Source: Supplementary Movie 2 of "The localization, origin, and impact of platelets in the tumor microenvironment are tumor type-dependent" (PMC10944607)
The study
The authors compare two mouse tumors, AT-3 mammary tumors and B16F1 melanoma, asking where platelets are found in them and what happens when platelets are depleted.

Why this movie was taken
It is part of the basic description of platelets in tumor vessels of living mice. AT-3 cells were injected under the dorsal skin of a wild-type mouse and grown for 5 to 7 days before a dorsal skinfold chamber was implanted for intravital imaging. Green is FITC-dextran (2000 kDa), injected intravenously to show the blood space; red is an injected fluorescent antibody to GPIX, a platelet surface protein. Tumor cells are not labelled. Single panel. The printed clock runs from 00:00 to 10:34 (apparently min:s), 118 frames, about 5.4 s apart if evenly spaced. Scale bar 20 µm. The legend does not explain the white arrow.

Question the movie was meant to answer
Where are platelets in the tumor microcirculation, and how do they behave there over time?

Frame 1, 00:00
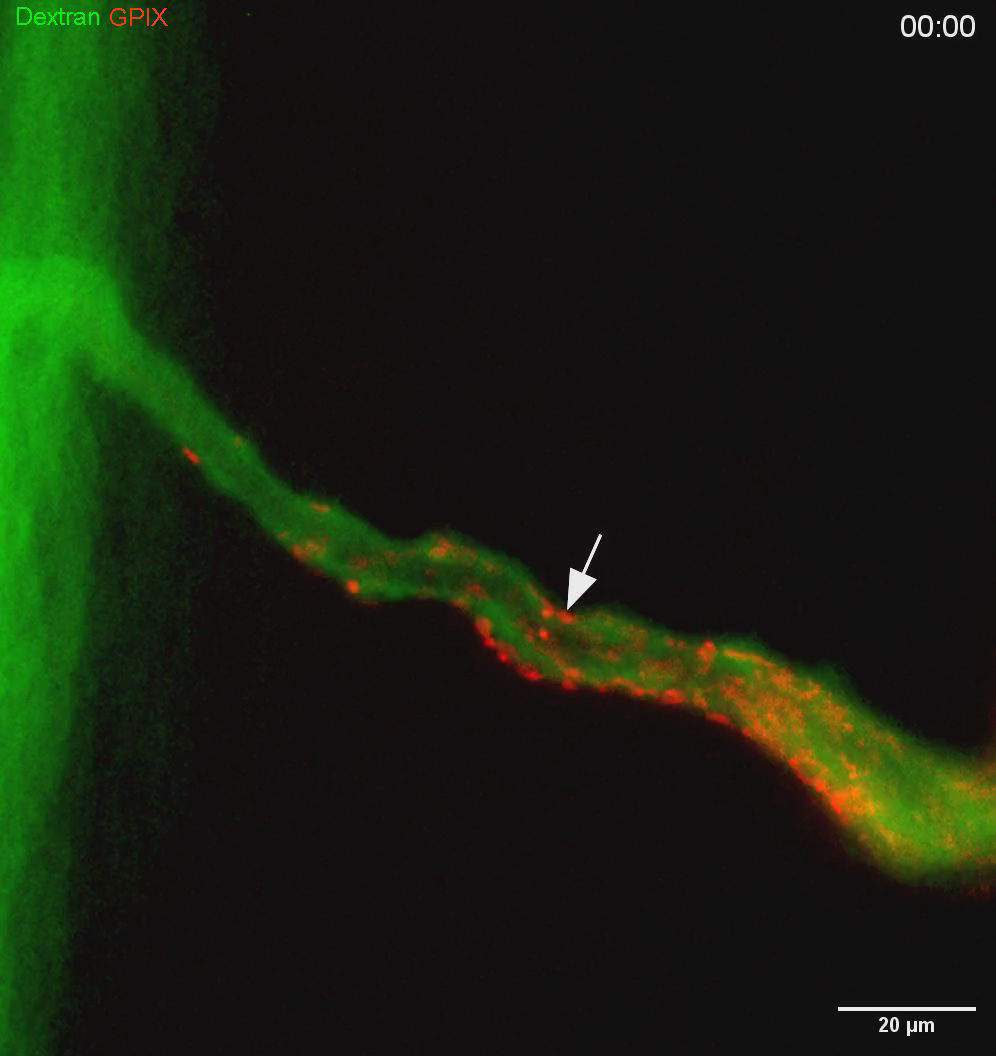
The system is a small vessel in the bed of a young AT-3 mammary tumor, joined to a larger vessel, with platelets inside it. In healthy microvessels, red cells crowd the stream centre and push platelets toward the wall, but intact endothelium keeps them from sticking by releasing nitric oxide and prostacyclin. Tumor endothelium is often inflamed, leaky and slowly perfused, which can favour adhesion, for instance through von Willebrand factor binding the GPIb-IX-V complex that contains GPIX. The antibody therefore shows where platelets are, not whether they are activated.

At the start the branch is open to plasma: dextran fills it from the junction, where it is roughly 8 µm wide, to a winding, wider far segment. The 2000 kDa tracer shows no obvious leak; the haze beside the large vessel is probably out-of-focus light. Platelet-sized GPIX spots line the branch wall, singly and in short rows, and merge into denser patches farther from the junction. No plug fills the lumen. The large vessel shows no distinct platelets, perhaps because fast flow or defocus blurs them. Sharp spots suggest slow or attached platelets, but only later frames can separate adhesion from transit and reveal flow direction.

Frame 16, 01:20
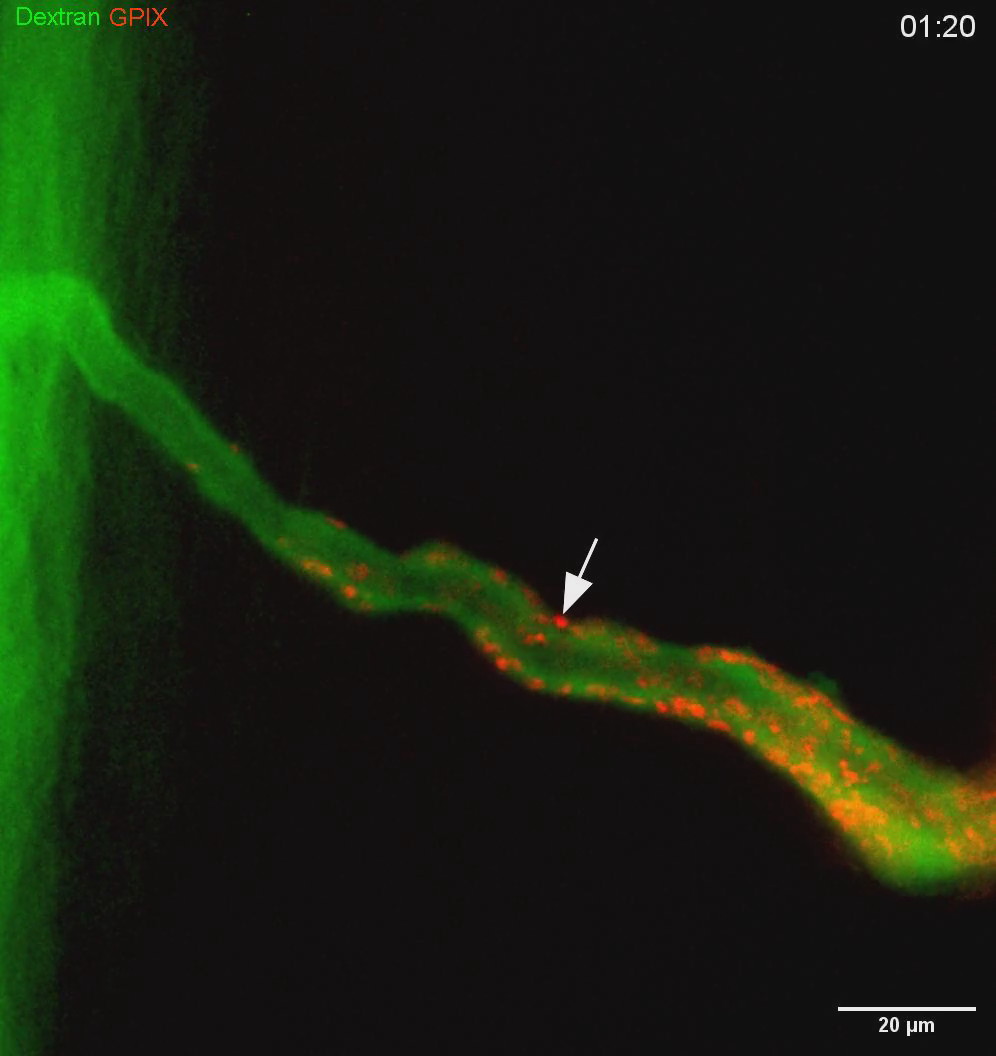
Some platelets are now better explained as attached to the vessel wall than as passing through. The arrowed GPIX spot, probably one platelet or a very small cluster, stays at the same wall notch for 80 s, shifting only with the whole vessel, and a neighbour just inside it persists too. Even slow capillary flow would normally carry a free platelet out of view within seconds. Complete stasis could also hold platelets still, but near the junction GPIX spots come and go between frames, so at least some are mobile there.

The far, wider segment keeps its dense platelet cover, especially along one side of the bend. Its spots look more separate now, but a small focus shift could explain this, so I would not call it recruitment. The dextran-poor core is probably a stream of red cells beside plasma-rich margins. The lumen stays open and no aggregate clearly grows, which fits stable wall adhesion, perhaps through GPIb–von Willebrand factor, rather than a propagating thrombus. Flow direction remains unclear.

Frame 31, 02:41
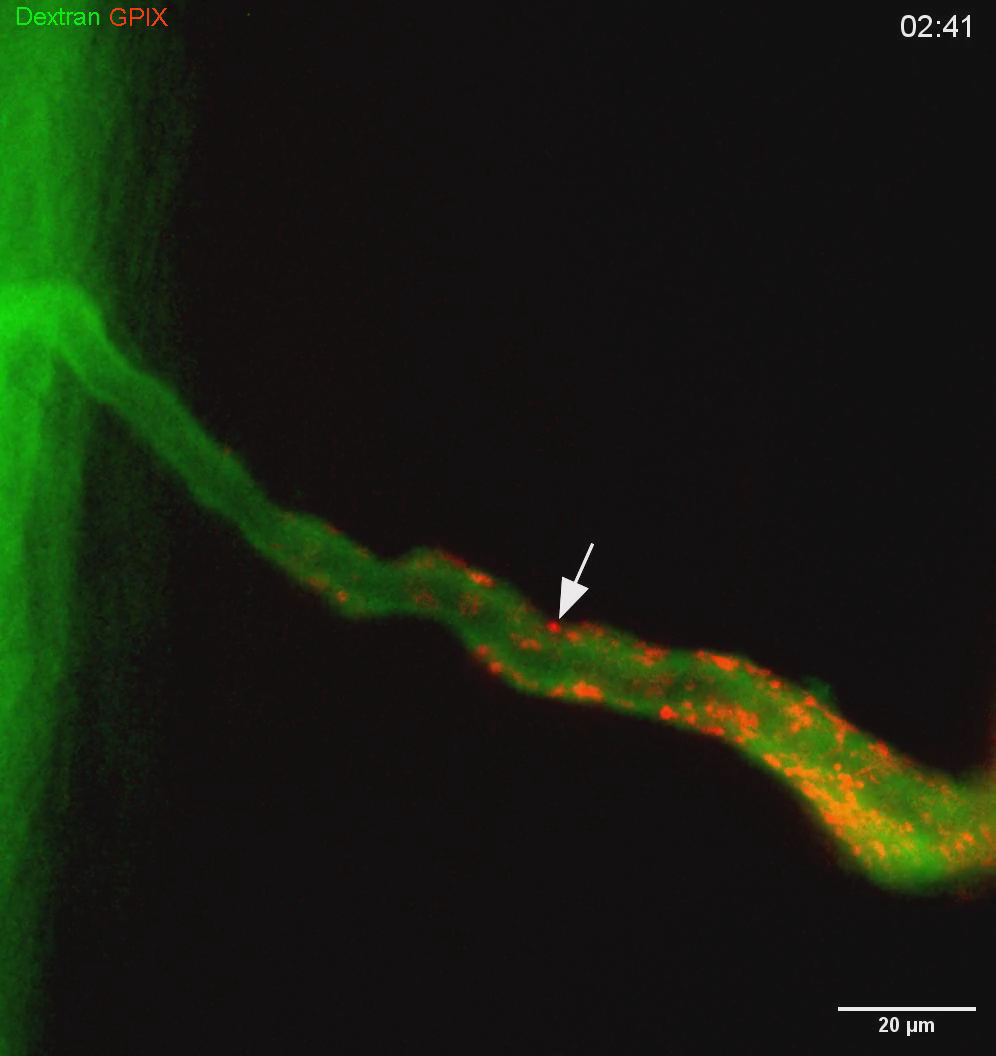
The arrowed platelet, or small cluster, is now held at its wall notch for at least 2 min 41 s, and the blood beside it is probably still moving. The lumen next to it briefly fills with brighter dextran at 01:36, then the dextran-poor core returns by 01:47. This fits a plasma gap passing between red cells, so the case for adhesion over complete stasis is stronger, although a focus shift could contribute.

Platelets around it are less uniform. A compact group persists on the opposite wall just before the wide segment, while GPIX spots toward the junction still come and go, probably through transit, brief tethering or loss of focus. At the bend, many spots blur out at 02:14 and return by 02:30 in a similar distribution, so this looks like a focus change rather than mass detachment and reattachment.

The lumen stays open and no cluster steadily enlarges, so platelets appear to line the wall without building an occlusive thrombus.

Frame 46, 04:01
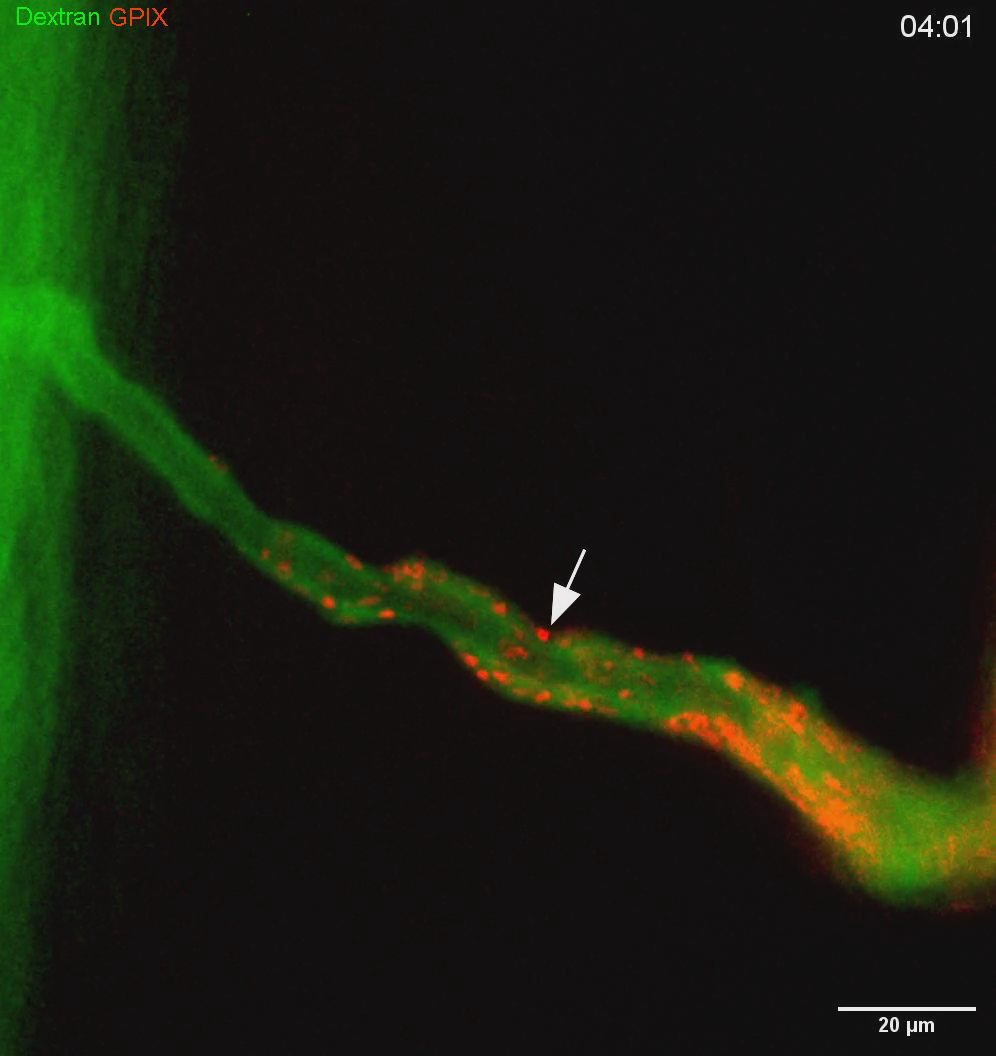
The arrowed platelet, or very small cluster, stays anchored at its wall notch to 4 min 1 s. It dims around 03:08 and 03:35 and then sharpens again at the same place, which fits drifting focus better than release and replacement.

Elsewhere, platelets seem to redistribute, but much of this is probably optical. At 04:01 more GPIX spots abruptly become distinct along the junction side of the branch, while those at the bend blur into a continuous band, as expected if the focal plane now cuts the vessel differently. Near the junction, focus cannot be the whole story: the platelet at the wall corner stays recognisable, though dim, while spots in the lumen beside it change more from look to look, so some platelets there are probably in transit.

A bright GPIX cluster also sits on the arrowed wall, toward the wide segment, from 03:35 to 03:56. It is reduced to small spots at 04:01, in the same step as the focus change. It may be a small aggregate that left, but a wall cluster passing out of focus is the simpler reading. Dextran still fills the lumen, with no occlusive thrombus.

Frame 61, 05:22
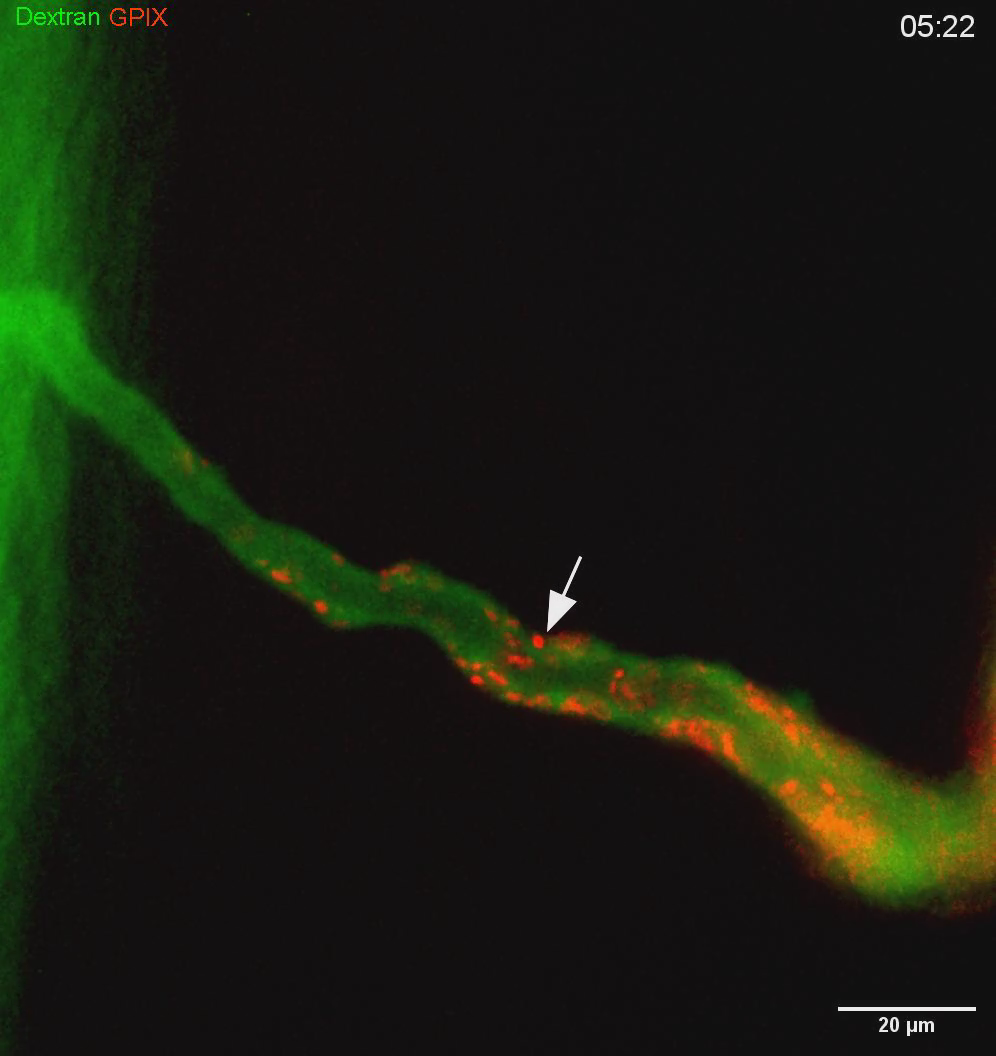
The arrowed platelet or very small cluster is still anchored at its wall notch at 5 min 22 s, sharp and no larger, so it has not seeded a visible thrombus.

The main change is a loose platelet group about 12 µm from it, toward the wide segment. Only scattered GPIX spots lie there at 04:01, but by 04:28 several form a patch about 5 µm across that keeps its place, though not its exact shape, to 05:22. Holding position for nearly a minute suggests tethering. The platelets may sit on the near or far wall, seen face-on across the lumen, or perhaps on an unlabelled adherent leukocyte, given their partly ring-like outline at times. A shift in focal plane could also have revealed platelets already there.

Beside the arrowed platelet, more GPIX spots show across the narrow lumen from 04:55, which could be local gathering or focus. Dextran continues past both groups, so the branch stays open. Near the junction, spots still come and go without a readable direction of travel.

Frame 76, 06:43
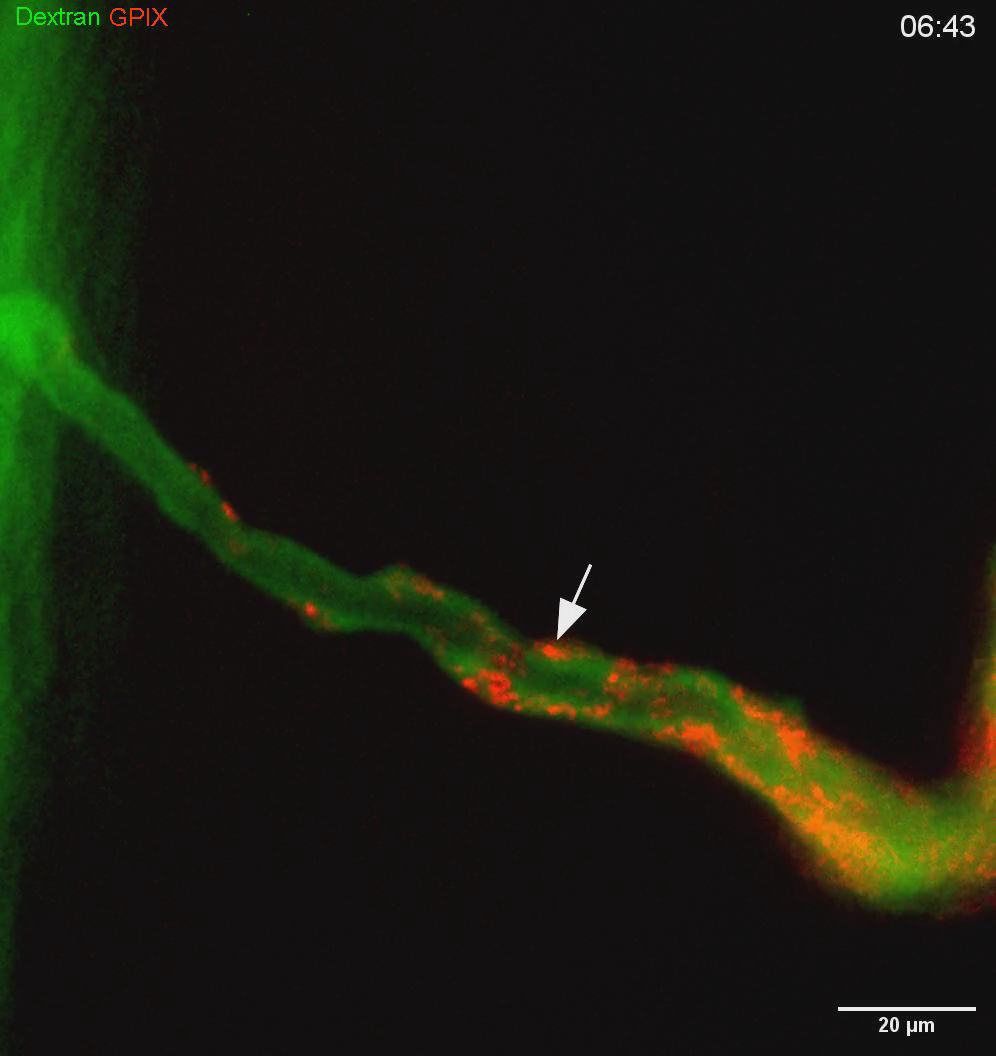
The arrowed GPIX signal leaves its notch in this interval and settles farther along the same wall. It is still compact there at 05:27, smears into several touching spots from 05:33, and by 06:05 its brightest part lies about 2 µm closer to the wide segment, reaching about 3 µm by 06:43, while the notch itself has dimmed. Wall platelets nearby, on the opposite side and at the junction-side corner, keep their places, so this is not vessel drift. One platelet may have crept or been dragged along the wall; on inflamed endothelium, adherent platelets can reposition in this way (PMC7666582). Alternatively, it detached while a neighbour, already dimly visible on that side, came into focus. The smear hides identity.

On the opposite wall, GPIX spots form a tighter, partly ring-like cluster at 06:27 and 06:43. It could be a small, loose aggregate or platelets around an unlabelled leukocyte. The group toward the wide segment keeps its site but changes shape, looser by 06:16 and patchy again at 06:43, which suggests weak, reversible contacts, although focus contributes.

Nearer the junction, the corner spot stays attached. Dextran still fills the branch, with no occlusive thrombus.

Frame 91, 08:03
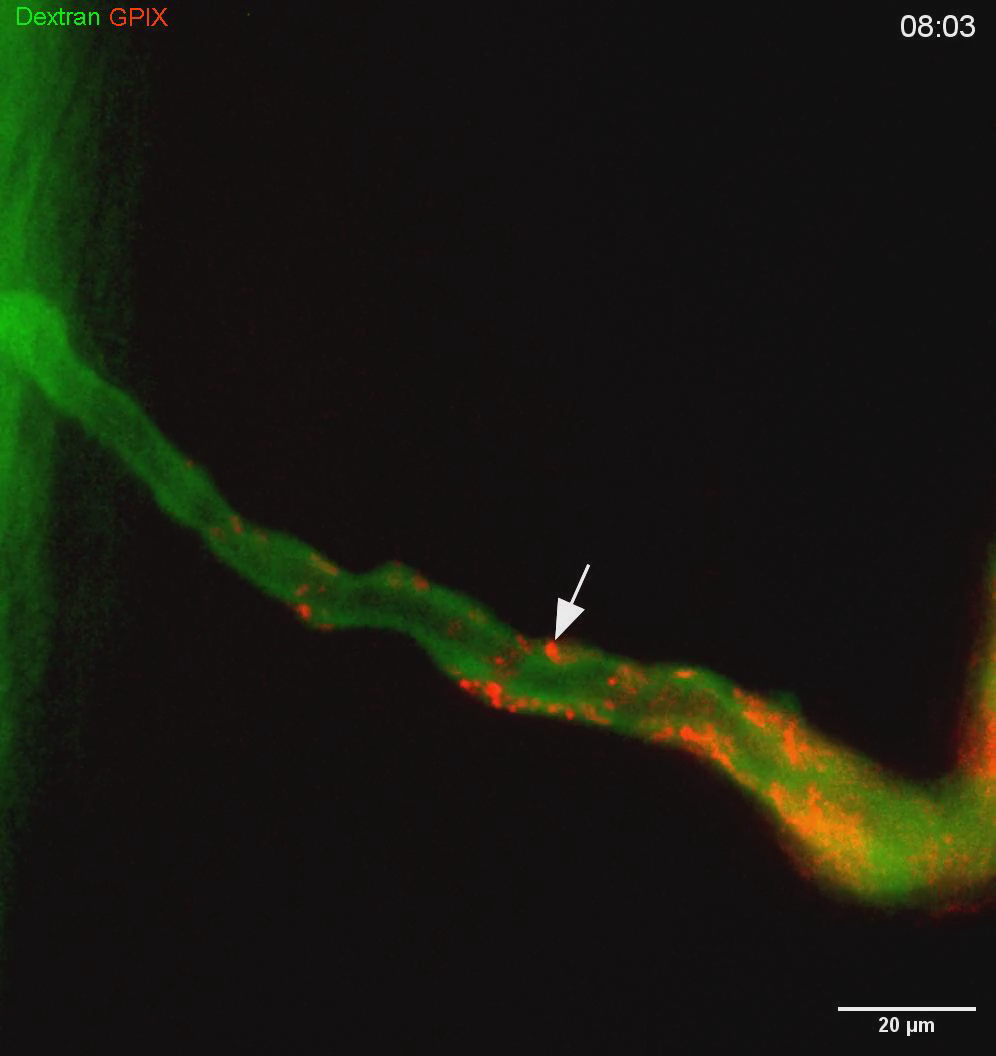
The arrowed GPIX signal is again a compact spot from 06:59 and stays wall-bound to 8 min 3 s, but about 3 µm beyond the notch it occupied up to 05:27. The displacement seen in the previous interval was therefore lasting, and that notch now holds little signal. This fits a platelet that moved a short way and stuck again, or a second platelet that took over as the visible one.

Nearer the junction, one platelet holds its wall corner throughout, while spots in the narrow stretch beside it change position at nearly every look. Because the corner platelet stays sharp, focus alone explains this poorly, and many of these platelets are probably passing or touching down briefly. Direction is still unreadable.

The ring-like cluster opposite the arrow has opened into a row of spots along the wall without losing much signal, so it looks rearranged rather than dispersed. The group toward the wide segment has thinned after re-forming a ring at 07:20–07:36, which fits loose, reversible contacts. The denser wall patches beyond persist, and dextran still fills the open branch.

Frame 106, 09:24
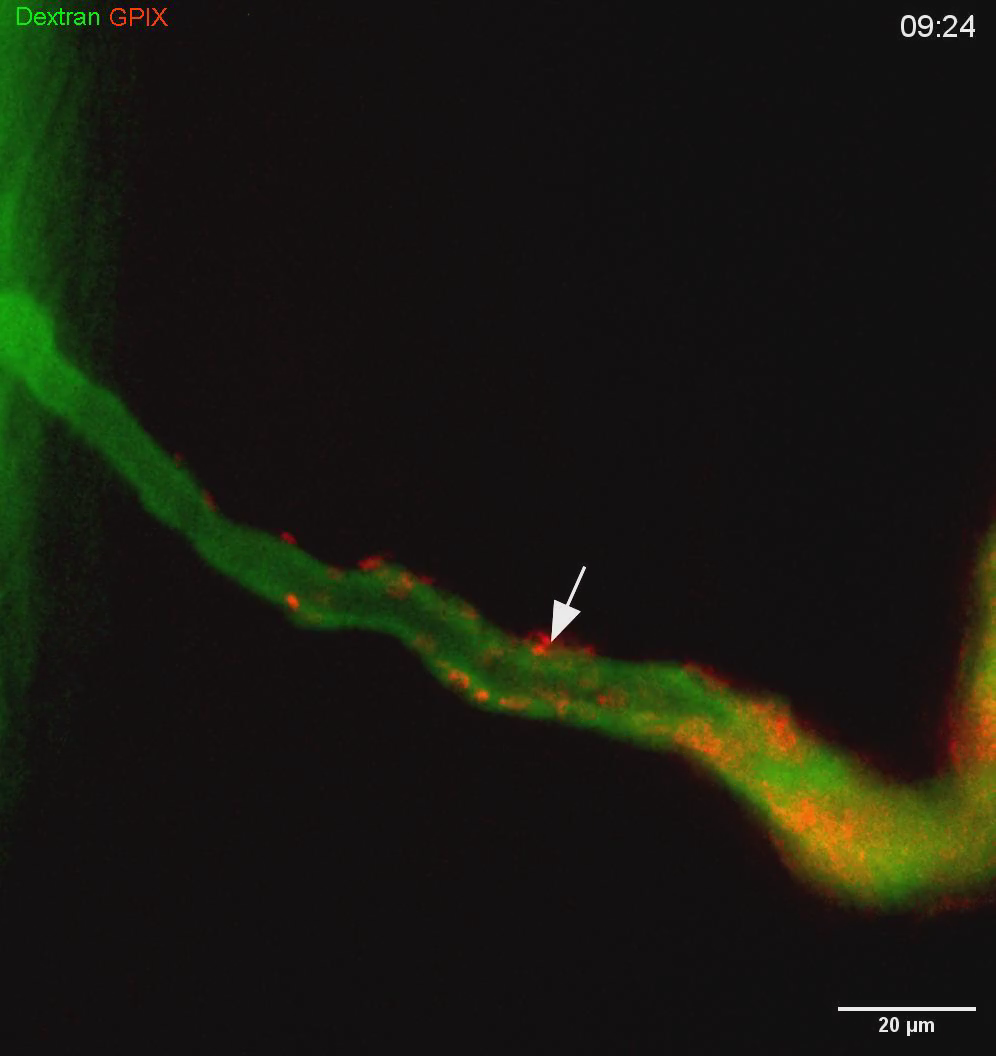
A loose group of platelets now travels along the vessel toward the wide segment. It re-forms about 12 µm beyond the arrow at 08:46, opens into an arc around a dextran-poor area at 08:57, and by 09:19 has moved roughly 5 µm as a cluster, at nearly 10 µm per minute, while platelets on the wall beside it stay put. Unattached platelets would normally be swept away within one or two looks, so the group is probably rolling, dragged along the wall, or carried by an unlabelled crawling leukocyte; platelets moving with leukocytes are known from inflamed vessels (PMC7666582). It is not visible at 09:24, but that frame is blurred.

The arrowed signal stays wall-bound, and from 08:08 GPIX along the wall just beyond it roughly doubles in area, from about 7 to 15 µm². Its outline varies, but most looks remain above the earlier level. Platelets may have joined there, or neighbours come into focus.

Nearer the junction, the corner platelet holds while others come and go. At 09:24 GPIX seems to lie outside the upper wall, but opposite-wall spots shift the same way, so tissue motion between channel exposures fits better than exit. The branch remains open.

